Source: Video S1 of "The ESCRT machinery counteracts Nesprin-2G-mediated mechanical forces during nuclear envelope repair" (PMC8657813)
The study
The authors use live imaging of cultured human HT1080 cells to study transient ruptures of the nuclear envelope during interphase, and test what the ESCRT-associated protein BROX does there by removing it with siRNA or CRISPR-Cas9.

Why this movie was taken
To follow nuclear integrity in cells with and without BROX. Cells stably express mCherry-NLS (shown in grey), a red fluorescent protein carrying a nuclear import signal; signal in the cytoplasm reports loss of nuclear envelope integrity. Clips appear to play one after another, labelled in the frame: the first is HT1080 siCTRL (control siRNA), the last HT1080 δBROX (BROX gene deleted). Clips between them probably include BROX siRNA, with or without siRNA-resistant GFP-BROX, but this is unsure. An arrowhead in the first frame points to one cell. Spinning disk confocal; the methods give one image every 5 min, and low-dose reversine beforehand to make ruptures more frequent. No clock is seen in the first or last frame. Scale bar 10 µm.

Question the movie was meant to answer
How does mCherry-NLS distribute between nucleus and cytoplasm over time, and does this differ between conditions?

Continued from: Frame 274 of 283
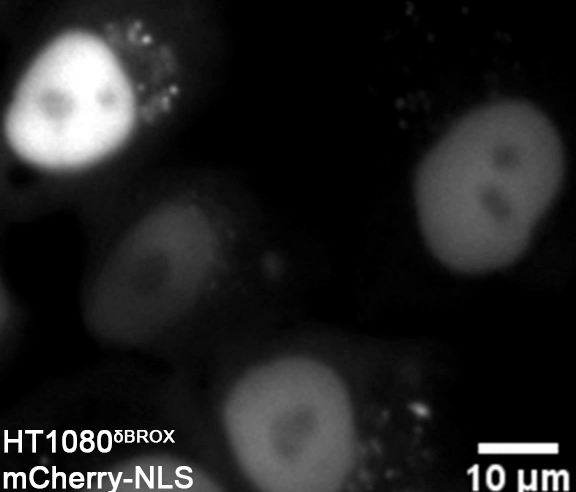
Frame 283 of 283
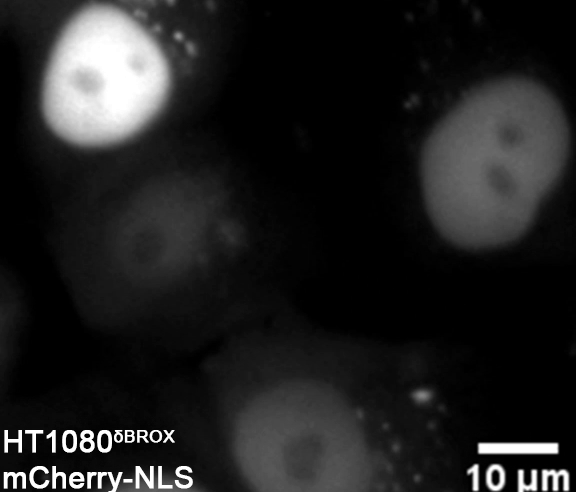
Two BROX-deleted cells lose their nuclear barrier almost together, but over this short window they do not behave alike. The lower neighbour holds its mCherry-NLS through frame 277; at frame 278 the reporter has flooded its spread cytoplasm, leaving the nucleus only faintly brighter. A clearer outline is back at frame 281 and strengthens by frame 283 as the cytoplasm dims. Import thus overtakes leakage within three images (about 15 min at 5 min per image), near the wild-type pace, although the nucleus is still well below its earlier brightness. A small hole could shrink or close quickly without BROX, perhaps through BAF, LEM-domain proteins or ESCRT-III recruited another way.

The slowly repaired cell still shows its nucleus at frame 279, then loses most of its contrast at frame 281, its third major rupture, with little refilling in the single further image. Two other nuclei stay sharp, arguing against focus loss. The lower neighbour also leaked about two images before this cell did around frames 224 to 228, so shared strain is possible.

Repeated ruptures in both cells point to envelopes under stress as well as slow repair, and the neighbour's quick rebounds show that delay is not universal. The prolonged recoveries still fit a role for BROX in repair, but this movie alone cannot establish it.

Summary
Importins and RanGTP concentrate mCherry-NLS in the nucleus, and the sealed envelope keeps it there. When the envelope tears, the reporter leaks out; once the hole shrinks or closes, import refills the nucleus. Times assume 5 min per distinct image; after the first clip about two frames in five only repeat the image before. A mitosis in the siBROX clip fits that pace; the wild-type images may be further apart, because cells move unusually far between them.

The control nucleus blebbed at frame 18, emptied at frame 19 and regained about half its signal by frame 23 (20 min). The marked siBROX nucleus, weakly expressing but intact, emptied by frame 51, regained roughly 60% by frame 71 (60 min) and about 90% by frame 83 (95 min). The rescue nucleus emptied at frame 101 and was half refilled by frame 105 (10 min). The wild-type nucleus emptied at frame 131, was half refilled by frame 134 (two images) and nearly full by frame 139. One BROX-deleted nucleus emptied at frames 174 and 228, needing 13 and 24 images (about 1 and 2 h) for a clear edge; it leaked partly at frame 204 and ruptured again at frame 281. Its lower neighbour leaked partly around frames 188 and 224 and strongly at frame 278, starting to recover within about 15 to 40 min each time.

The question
The movie answers this partly. It clearly shows how the reporter moves: mostly nuclear, then spread through the cell after rupture, then nuclear again (frames 18–27, 100–111, 129–139). BROX-depleted and BROX-deleted cells also hold it, and depleted daughters rebuilt nuclei after mitosis (63–68), so import and retention do not require BROX. Return was slower in the marked siBROX cell (51–83) and one deleted cell (174–196, 228–268), and rapid in the rescue cell, supporting a role in timely repair. But the siBROX cell was dim, other deleted cells mended partial leaks quickly (183–198, 204–209, 221–231), and few cells were followed. Hole closure and ESCRT-III were not visible.

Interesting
1. The same deleted nucleus emptied three times, each 32 images apart (about 2.7 h), with a partial leak between. Its tapering lower end, blebbed before the second loss, suggests a persistent weak site. The recurrence is clear, the cause a guess. Imaging lamins and BAF would test whether one site reopens, and relaxing actomyosin whether force drives it.

2. Twice the lower deleted neighbour leaked about two images before the slowly repaired cell (224 then 228; 278 then 281). Shared mechanical strain could trigger both, with hole size setting recovery; coincidence is possible. Traction-force imaging and laser-made holes of known size would separate these.

3. The rescue nucleus regained its barrier with its protrusion still attached, while its deeply cleft neighbour stayed closed. Sealing probably does not require restoring nuclear shape, and deformation alone does not predict rupture. Yet blebs preceded rupture in the control, siBROX, rescue and one deleted cell. Following lamin gaps and DNA in many blebs would test what makes one fail.

